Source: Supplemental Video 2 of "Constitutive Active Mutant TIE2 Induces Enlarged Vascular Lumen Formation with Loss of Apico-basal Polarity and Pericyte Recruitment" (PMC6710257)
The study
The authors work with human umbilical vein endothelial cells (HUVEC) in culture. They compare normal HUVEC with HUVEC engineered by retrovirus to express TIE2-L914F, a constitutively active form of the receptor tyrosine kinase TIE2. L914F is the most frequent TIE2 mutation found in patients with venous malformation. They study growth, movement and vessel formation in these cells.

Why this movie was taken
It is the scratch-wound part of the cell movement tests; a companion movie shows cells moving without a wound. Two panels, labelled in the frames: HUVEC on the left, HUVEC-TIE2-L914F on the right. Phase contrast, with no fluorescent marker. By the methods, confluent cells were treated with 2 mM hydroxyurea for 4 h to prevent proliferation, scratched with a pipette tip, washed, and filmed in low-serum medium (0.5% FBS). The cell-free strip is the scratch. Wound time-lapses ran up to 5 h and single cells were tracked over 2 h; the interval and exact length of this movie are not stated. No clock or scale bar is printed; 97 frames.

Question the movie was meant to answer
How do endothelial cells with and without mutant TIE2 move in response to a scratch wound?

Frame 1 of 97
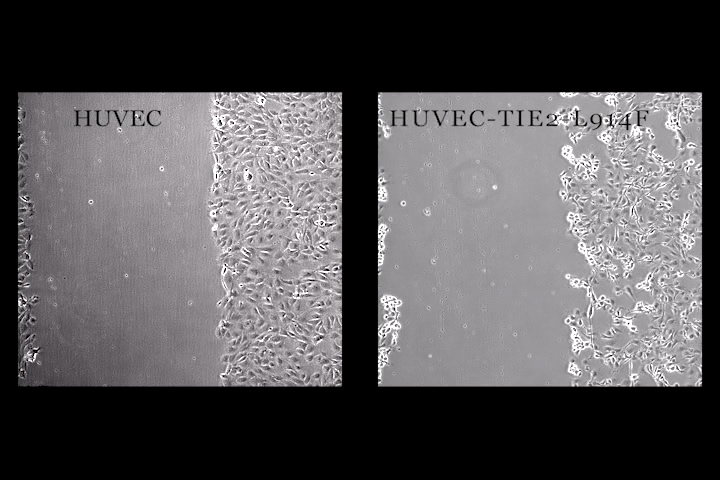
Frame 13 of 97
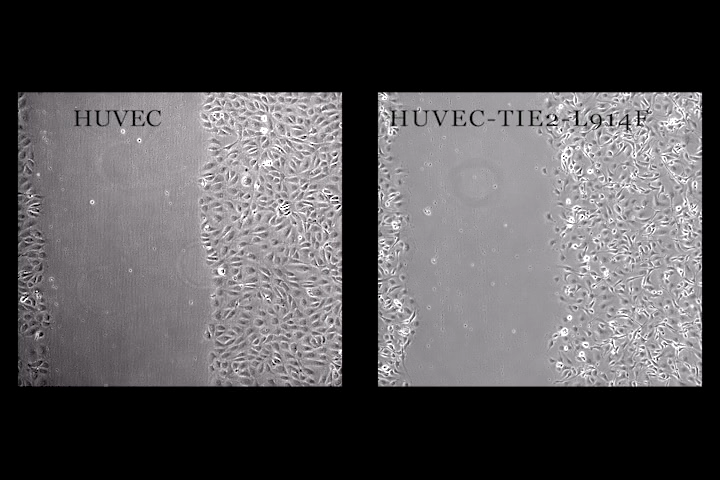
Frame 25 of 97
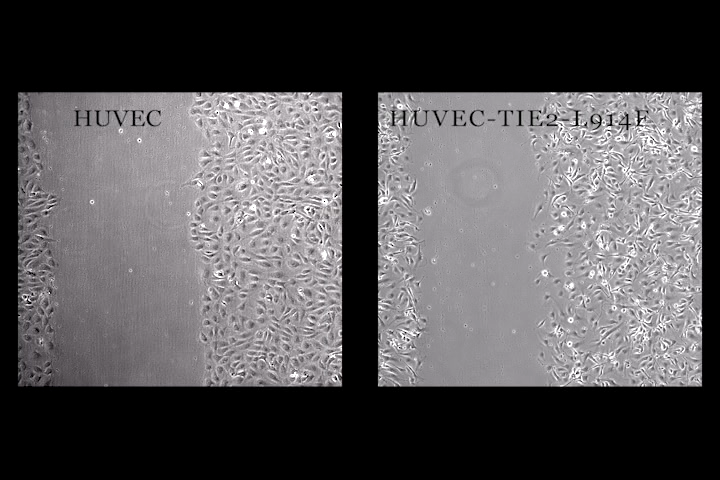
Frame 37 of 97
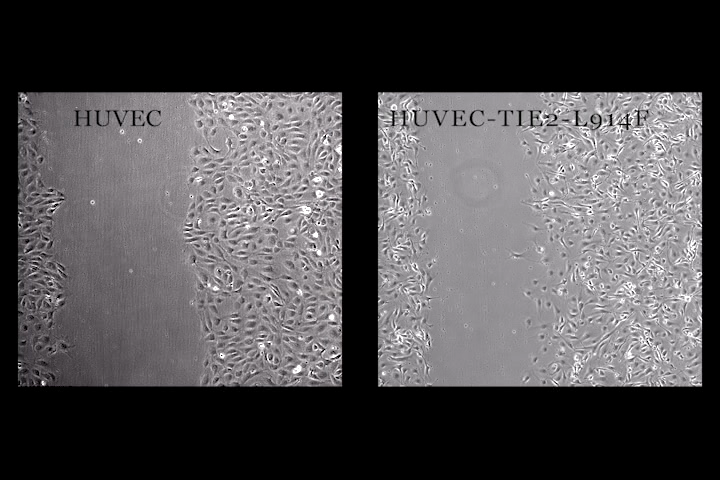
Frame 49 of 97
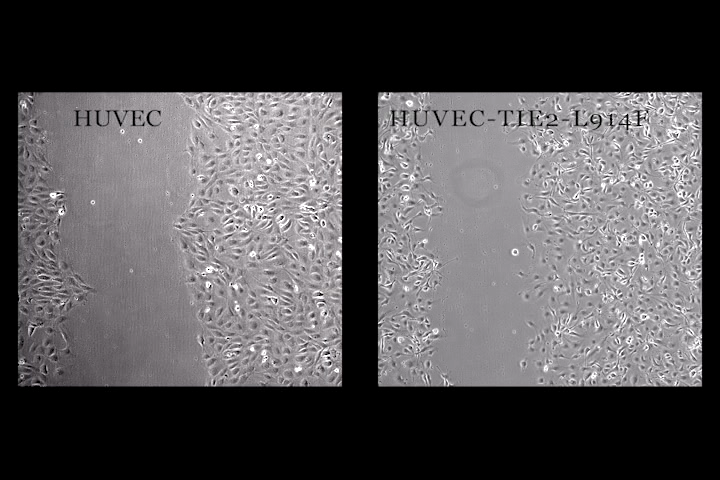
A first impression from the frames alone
Mutant layer starts contracted into bright clumps and respreads, while control barely reacts. Seen: mutant cells at frame 1 form rounded clumps with bare patches, also away from the cut, and most flatten by frame 13; the control is already a sheet. Inference: mutant cells may be hypercontractile or weakly anchored, so that scratching and washing trigger a layer-wide retraction. Respreading from this state may also inflate the early mutant gain in closure. Different handling or a longer delay before filming the control could produce the same picture.

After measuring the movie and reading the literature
Mutant layer starts shrunken and quickly respreads
In one scratch-wound movie the TIE2-mutant endothelial layer starts pulled into bright rounded clumps with bare patches that fill by the third recorded image, while the normal layer relaxes only mildly; with one field per cell type, nothing shows whether the mutation or the handling caused it.

The tests that would decide the cause cannot be run: nothing was filmed before the scratch, there is one field per cell type, and there is no wash-matched or TIE2-WT movie.

What is seen is clear. In the one mutant field, both margins begin as rows of rounded, bright clumps, strands join some clusters, and bare patches open inside the layer. In the one control field the layer is a sheet with a thin bright rim. Larger bare patches cover 4.4% of the mutant interior at frame 1, 3.3% at frame 3 and 0.1% at frame 4; the control has none. Because every third frame is a blend, this means two true images with patches and none from the third. The drop appears in all 12 detector settings, though loose settings also find small holes in the control. Margin brightness falls more slowly, from 11.3% to 7.3% by frame 13. The control falls too, from 6.3% to 3.4%, so it reacts, but less. Debris stays sharp and still, excluding focus and drift.

The first reader proposed that respreading may inflate mutant closure. Closure is equal in frames 1-7, when the patches fill. The mutant is 1.8 times faster in frames 7-28, and not faster overall after 28. But that split was chosen after seeing the curve. In 12-frame windows the mutant remains slightly ahead to frame 61, and at equal gap width it is faster in 5 of 5 bands. Inflation is therefore unproven and partly opposed.

Cause is untested. Sheets retract when opened and then spread before they migrate, endothelial scratches close fast then slow, and the methods give a wash and medium change without a stated delay. Handling or timing is my preferred account, about 60%. A mutation effect, by contractility or weak anchorage, is about 30%. Reviewed evidence of reduced fibronectin deposition or more proteases would favour it; raised adhesion genes in L914F iPSC endothelium, flat sparse cells in the companion movie and spread margin cells at 2 h in Fig 1G do not, though none tests a washed, freshly cut layer.

The paper does not describe or plot this in the passages and figures examined. Its own conclusion on faster mutant closure has replicates and a TIE2-WT control and is not undermined here. What remains is modest: one well-documented pulled-in start, and a reason to match washing and delay and to plot gap width against time in the replicates.

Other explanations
(1) Mutation makes the layer more retractile or weakly anchored: about 30%. For: a review says mutant TIE2 lines may deposit less fibronectin or make more proteases; Fig S5 shows mutant cells in thin net-like groups in one image. Against: one field; sparse mutant cells in S1 are flat (at other density and without a wash, so weak evidence); L914F iPSC endothelium upregulates cell-substrate adhesion genes; at 2 h the mutant margin in Fig 1G has spread cells with stress fibres. Contractility and anchorage cannot be separated.
(2) Layer clumped or patchy before the scratch (hydroxyurea, subconfluence): about 9%. Rapid hole filling argues against permanent patchiness, but there is no pre-scratch frame.
(3) Focus, drift or display artefact: about 1%, rejected.
Side claim, that respreading inflates early mutant closure: not shown, and partly opposed. There is no mutant lead in frames 1-7 when the holes fill; the lead is largest in 7-28, after that; and at matched gap width the mutant stays faster. Unpacking margin clumps may still contribute.

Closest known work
Nearest: PMC3167843 (opened, passages): epithelial sheets retract over many cell diameters when opened; healing is spreading then migration, and initial spreading is discounted when rates are compared. Same process; epithelium, enzymatic opening, no TIE2.
PMC8064576 (opened, passages): pulmonary endothelial scratch closure is fast then slow. Same slowing; no TIE2.
PMC13493436 (opened, passages): review; mutant TIE2 lines may deposit less fibronectin or make more proteases.
PMC11303492 (opened, passages): L914F iPSC endothelium, adhesion genes up.
PMC10235597 (opened, passages): L914F HUVEC scratch, 0 and 24 h only.
PMC13136223 and PMC5047623, opened, passages: L914F co-culture; Tie2-integrin adhesion.
Left as new: only the sight of this pulled-in start in one L914F scratch field, with its timing. Not found in the passages read; not an exhaustive search.

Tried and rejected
My earlier claim that the mutant lead is confined to the early part is withdrawn: it depended on a split at frame 28 chosen after the fact, and the matched-gap test went against it. My earlier statement that patches fill by the next image is corrected to the third true image. Hole detectors in checks missed holes visible by eye or were noisy and were discarded; margin position in a check was unstable for the mutant. Focus, drift and brightness rejected as causes. Low-threshold control gap has one mask glitch at frame 85. No physical time or scale could be assigned.

